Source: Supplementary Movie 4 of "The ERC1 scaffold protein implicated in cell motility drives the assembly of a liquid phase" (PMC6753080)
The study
The authors examine how ERC1/ELKS, a scaffold protein that works with partners such as liprin-α1 and LL5 in cell migration, is organised in the cytoplasm. They use live imaging, photobleaching, electron microscopy and deletion mutants. COS7 cells serve as a simple system for following ERC1 accumulations.

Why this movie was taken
It is part of the basic description of how cytoplasmic ERC1 accumulations behave over time. A living COS7 cell is transfected with full-length ERC1 tagged with GFP; no other treatment is mentioned for this movie. It is a single grey-scale panel showing a small region of a cell, and brighter means more GFP-ERC1. Live confocal imaging, 63x lens, central cytoplasmic plane, at 37 °C. One frame every 0.52 s for about 42 s (80 frames). There is no printed clock or scale bar, and the pixel size is not given.

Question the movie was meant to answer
How do the bright GFP-ERC1 accumulations behave over tens of seconds, in shape, position and relation to one another?

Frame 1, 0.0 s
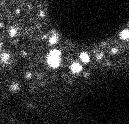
ERC1 is a long, largely coiled-coil scaffold protein. In migrating cells, it is known to assemble with liprin-α1 and LL5 into platforms near the cell edge that support adhesion turnover and protrusion (PMC5034239). Its many self- and partner-binding surfaces let it concentrate in the cytoplasm, particularly when overexpressed, as it probably is in this transfected COS7 cell; its disordered N-terminal stretch is needed for ELKS proteins to condense (PMC10267580). The movie tests what kind of assembly results: solid aggregates should keep their outlines and stay separate on contact, liquid-like condensates should round up and coalesce, and cargo on membranes or microtubules might make directed runs.

At the start, GFP-ERC1 is split between a dim, dispersed cytoplasmic pool and dense bodies of very different sizes. Most of the bright bodies are compact and roughly round, as expected if surface tension shapes them, though a small aggregate or vesicle cluster could look similar at this resolution. The largest is elongated, with a slight shoulder, so it may be two bodies touching or partway through merging; saturated signal hides any internal boundary. Beside it, two mid-sized bodies lie close together but still distinct. Fainter spots may hold less ERC1 or lie outside the focal plane. The smooth-edged dark area that the cytoplasm curves around is most probably the nucleus, which excludes ERC1; on the other side the dispersed signal fades gradually, probably where the cell leaves the focal plane or ends.

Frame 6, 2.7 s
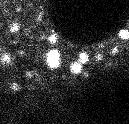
The ERC1 bodies are jostling over short distances, and two of them have now come together. The mid-sized pair beside the largest body has closed its gap, mostly in the first second or two, and now touches across a narrow waist. Each keeps its own round outline, so this is contact, or at most the start of a neck, and not yet fusion. Blur and saturation could also bridge a very small gap. If the bodies are liquid, the waist should widen and the pair round up; adhering solids would stay as a doublet.

The largest body has lost most of its shoulder and become a smoother oval, as expected if surface tension is relaxing an earlier merger, though slight rotation or a focus shift could do the same. One body deeper in the cytoplasm drifted a short way, mainly in the first half-second, while its neighbours barely moved. That suggests local cytoplasmic jostling, with no sustained directed run so far.

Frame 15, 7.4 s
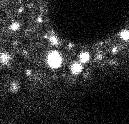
The largest ERC1 body changes to a rounder outline, while the neighbouring pair stays in contact without fusing. The largest body broadens and shortens within the first second or two, so its length falls from about 1.4 to about 1.2 times its width, and it then holds a rounder but still slightly oval outline. Surface tension acting on a deformable body would do this, but an oval body tilting relative to the focal plane would too, and only a lasting change would favour the first.

The touching pair tells a cautious story. About six seconds after contact the two bodies still share only a narrow waist, each keeps its own outline, and their centres have moved slightly apart again. Fusion has not visibly progressed, so they may be viscous, held apart by a thin layer of cytoplasm, or simply overlapping in projection.

The body next to the largest one faded and became diffuse, then returned brighter and elongated, with a small spot at its side. This is probably movement through the focal plane, not ERC1 dissolving and reassembling. The other bodies only jostle locally, with no sign of sustained motor-driven transport.

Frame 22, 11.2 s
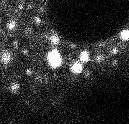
The ERC1 bodies keep their identities while being jostled in three dimensions, and no merger completes in this interval. The touching pair still meets only at a narrow waist, about ten seconds after contact. If both are simple low-viscosity droplets with an open neck, they should have rounded up further by now, so probably they are viscous, have not joined, or merely overlap in projection.

The largest body is again clearly oval, slightly narrower and longer, and back near its starting proportions. Its rounder outline was therefore reversible, which one-way relaxation under surface tension does not explain; rotation, deformation by moving cytoplasm, or a focal shift could.

Its smaller neighbour has become rounder and dimmer and now almost touches it, another possible encounter. Deeper in the cytoplasm, one body blurred by 9.6 s, then became compact again within about a second, slightly displaced. That favours passage through the focal plane over dissolution and reassembly of ERC1.

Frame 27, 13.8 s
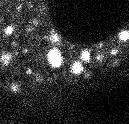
The ERC1 bodies that seemed joined now come apart slightly, so their contact did not become fusion. The pair still met at a waist until about 13.3 s, but by 13.8 s a thin, dimmer gap separates them, as the body nearer the dark region shifts a little away. This weakens the idea of a slowly widening liquid neck. Probably the two were close neighbours, separated by cytoplasm or overlapping in projection. It does not show that they are solid, because liquid droplets also need their surfaces to meet before they can merge.

The largest body stays oval, apart from a brief broader outline at 11.7 s. That change reversed within half a second, so rotation or focal movement explains it better than surface-tension relaxation. Its dim neighbour remains separate.

Deeper in the cytoplasm, one body became brighter and more compact, probably by moving into focus, and shifted about half its width, mostly in the last second. One late hop fits local jostling, though a short motor-driven step remains possible.

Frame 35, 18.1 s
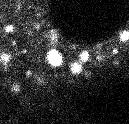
The close pair of ERC1 bodies stays together without fusing. The thin gap widens a little further until about 14.4 s, then closes to a faint bridge by about 15.5 to 16 s, and at 18.1 s they are still separate round bodies joined by only a faint waist. This repeated narrowing and reopening fits two neighbours moving slightly within confining cytoplasm, or overlapping in projection, better than a fluid neck pulling them into one. Something may tether them or hem them in, but the movie does not identify it.

The largest body ends somewhat shorter along its long axis, at nearly unchanged width, but it does not get there steadily: it shortens until about 16.5 s, looks elongated again at about 17 s, then shortens once more. Over the same time its long axis tilts by about 15 degrees. Turning of an oval body, or jostling of a soft one, explains this better than steady rounding under surface tension.

Its neighbour beside the dark region becomes dimmer and more diffuse, probably by leaving focus, and does not visibly fuse with it. The other bodies make only small local movements, so there is still no sign of sustained motor transport.

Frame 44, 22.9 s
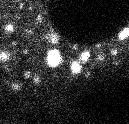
The ERC1 bodies remain separate and mostly caged, while individual ones turn or deform. The largest first shows a blunt corner on one side at about 20.7 to 21.3 s, becomes nearly round by about 22 s, and is then an upright oval at 22.9 s, whereas its long axis had been oblique. A corner that appears and vanishes, followed by a new long axis within about half a second, fits a soft body being deformed by moving cytoplasm at least as well as a rigid oval tumbling through the focal plane.

The body bordering the dark region, partly cut off by the field edge, lengthens along that boundary, mainly between about 19 and 20 s, peaks at about 20.5 s and then begins to shorten again. It may have been squeezed against the boundary, turned, or slid partly into view; no merger is visible.

The close pair still meets at most at a dim, narrow waist, which opens again to a faint gap near 20 s, without fusing. Deeper in the cytoplasm, a diffuse ERC1 patch sharpens into a spot by about 20 s beside a small neighbour, more likely by entering focus than by new assembly.

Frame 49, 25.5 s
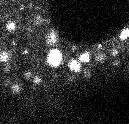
The close pair of ERC1 bodies parts, turns and draws together again, as loose neighbours would, without merging. A dim gap reopens between them from about 23.4 to 25 s. Over the same two seconds the body farther from the dark region slides toward the largest body, so the line joining the pair swings by about 13 degrees, and by 25.5 s the two are closer than before and again meet at a dim waist. More than 20 s after first contact both still keep their own outlines. Bodies that can separate and pivot are not yet joined by an open neck; they may be loosely tethered or simply crowded together.

The elongated body at the field edge shortens again by about 25 s, so turning or partial movement out of view explains its elongation better than a merger. The largest body stays an upright oval, while its dim neighbour sharpens around 24.5 s, then stretches and dims without visibly fusing with it.

Deeper in the cytoplasm, a faint spot near the dark region becomes diffuse, probably through focal movement, not ERC1 turnover.

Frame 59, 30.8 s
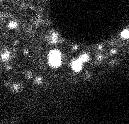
The close pair of ERC1 bodies now appears to begin fusing after more than 20 s as neighbours. They still met at a narrow waist at 29.2 s; by 29.8 s the contact has broadened, and by 30.8 s a wide, bright neck joins them into one lopsided body. The partner farther from the dark region also lengthens, so its outline is no longer independent. A long wait followed by a neck opening within about 1.5 s fits liquid-like bodies whose slow step is bringing their surfaces into true contact, probably by displacing cytoplasm between them, after which surface tension widens the junction. This weakens my earlier suggestion that high viscosity held them apart. Saturation or overlap could still mimic a neck, so rounding into a single body is the test.

The largest body stays an upright oval and its dim neighbour stays diffuse, without joining it. The other bodies only jostle or change focus, with no directed runs.

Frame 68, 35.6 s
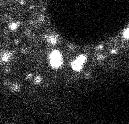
The joined ERC1 pair is coalescing into one body, as expected of viscous, liquid-like material. The neck holds without reopening, unlike the earlier contacts. The body shortens by about 15% along its long axis, and its length falls from about 1.9 to 1.6 times its width, giving a stubby, slightly lopsided oval by 35.6 s. The notch between the lobes becomes steadily shallower but is still faintly present on one side. Surface tension would do this, by drawing ERC1 into the neck and pulling the two ends together. Almost five seconds of relaxation has not produced a sphere, so the material is probably viscous or partly gel-like. Rotation or overlap could shorten the outline too, but they explain the lasting fading of the notch less well.

The largest body remains a slightly tilted oval. If it is made of the same material, something may be confining or deforming it, or its interior may flow less readily.

A small spot deeper in the cytoplasm fades between 33 and 34 s, probably leaving focus, and the other bodies only jostle.

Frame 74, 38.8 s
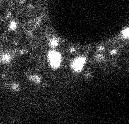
Two ERC1 mergers are now in progress: the first pair keeps rounding, and a second, dimmer pair deeper in the cytoplasm draws together into one patch. In the first, the last shallow notch smooths out mostly by about 37 s, and by 38.8 s the body is a compact, blunt oval, about 1.4 times as long as wide. Rounding without separation, about eight seconds after the neck broadened, fits viscous, liquid-like ERC1 flowing under surface tension; rotation could still contribute to the shortening.

The second pair has been two neighbouring spots for many seconds. They approach from about 36 s, are still two peaks at 38.3 s, and form one elongated patch at 38.8 s. Their summed signal stays about the same, so one of them drifting out of focus does not explain the loss of a spot. This is probably the start of another fusion, though overlap in projection remains possible.

The largest body's dim neighbour contracts to a sharper spot and edges closer, mostly after 37 s, probably rising into focus as it moves. Only a dim gap or faint bridge now separates them, which is an encounter and not yet fusion.

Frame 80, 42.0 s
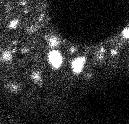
Both ERC1 mergers hold to the end of the movie. The first fused pair stays one body about eleven seconds after its neck broadened, with no returning gap, which is the best evidence here for coalescence. Its rounding, however, stalls: its length stays about 1.4 times its width, and from about 40 s the blunt oval turns into a wedge that tapers away from the dark region. Incomplete viscous or gel-like relaxation, squeezing by surrounding cytoplasm, or rotation could all produce this.

Deeper in the cytoplasm, the second pair completes a probable fusion. The elongated patch contracts to a single compact spot by about 41 s, as bright as or brighter than the larger partner was, while its total signal is kept; it never splits again, though it stretches briefly in a new direction at the end. Two bodies lined up along the viewing axis could look similar, but loss of one from focus would have lowered the signal.

The largest body remains a slightly tilting oval, and its dim neighbour stays close without joining it, so proximity alone does not ensure fusion within seconds.

Over these 42 s, ERC1 bodies mostly jostle locally, with two probable fusions and no sustained directed transport. That favours deformable, liquid-like condensates over rigid aggregates, but does not measure their fluidity or internal exchange.

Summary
ERC1 is a largely coiled-coil scaffold with many binding surfaces and a disordered N-terminal stretch that ELKS proteins need to condense (PMC10267580). In this COS7 cell, GFP-ERC1 is divided between a dim dispersed pool and dense, compact bodies of varied size, many of them beside a dark area that is most probably the nucleus. Overexpression probably promotes their assembly. Most bodies only jostle locally for 42 s, changing focus and shape, with no sustained motor-like run.

Two mid-sized bodies tell the main story. Distinct at 0 s, they close to a narrow waist by 2.7 s, then part and meet repeatedly, with gaps near 14, 20 and 24 s, keeping separate outlines until 29.2 s. Between 29.8 and 30.8 s a broad neck joins them. The notch between the lobes smooths out by about 37 s, giving a blunt oval by 38.8 s. It ends as a single wedge-shaped body, so rounding is incomplete. Surface tension acting on viscous, liquid-like material probably drives this merger. A second, dimmer pair deeper in the cytoplasm probably fuses too: two spots approach from about 36 s, form one elongated patch at 38.8 s and a compact spot by about 41 s, without losing total signal. The largest body stays oval and its dim neighbour never visibly joins it.

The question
The movie answers this largely. ERC1 accumulations persist as separate bodies that move over short distances, change outline modestly and can probably coalesce after prolonged proximity. The best evidence is the first pair: separate at 0 s, narrowly touching at 11.2 and 22.9 s, broadly joined at 30.8 s, and one body at 42.0 s; the second pair repeats the sequence more dimly. This favours deformable, liquid-like condensates over rigid aggregates. It rests on two probable fusions in a single optical plane, with saturated signal in the brighter one, so overlap and rotation are not fully excluded. Apparent fading and sharpening mostly fit focal movement, not ERC1 turnover. Fluidity and molecular exchange are not measured here; in a companion recording from the same study, a photobleached ERC1 body regains most of its signal within about a minute, and in another a large body divides, both as expected of a liquid-like phase.

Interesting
1. The first pair stays close for more than 25 s, repeatedly touching and parting, then joins within about 1.5 s. The second pair also sits side by side for many seconds before merging. Surface contact, not internal flow, may be the slow step, perhaps because cytoplasm or a coat separates the bodies; purified ELKS1 droplets can carry Rab6-bearing liposomes on their surface (PMC10267580), so a vesicle coat is conceivable. Confidence is moderate for the delay and low for its cause. Fast volumetric imaging, with membrane and cytoskeleton markers, would test it.

2. The largest body never settles into a sphere, and the fused one ends as a wedge. Gel-like material, confinement or a non-uniform interior could explain this. Confidence is moderate that they are non-round and low on the mechanism. Unsaturated three-dimensional imaging and partial photobleaching at different ages could separate these.

3. Bodies stay nearly in place, including those in the cytoplasm bordering the probable nucleus. Crowding or tethering to cytoskeleton or membranes may cage them, which would limit encounters. Confidence is fairly high for limited motion and low for tethering. Particle tracking before and after microtubule or actin depolymerisation would test it.

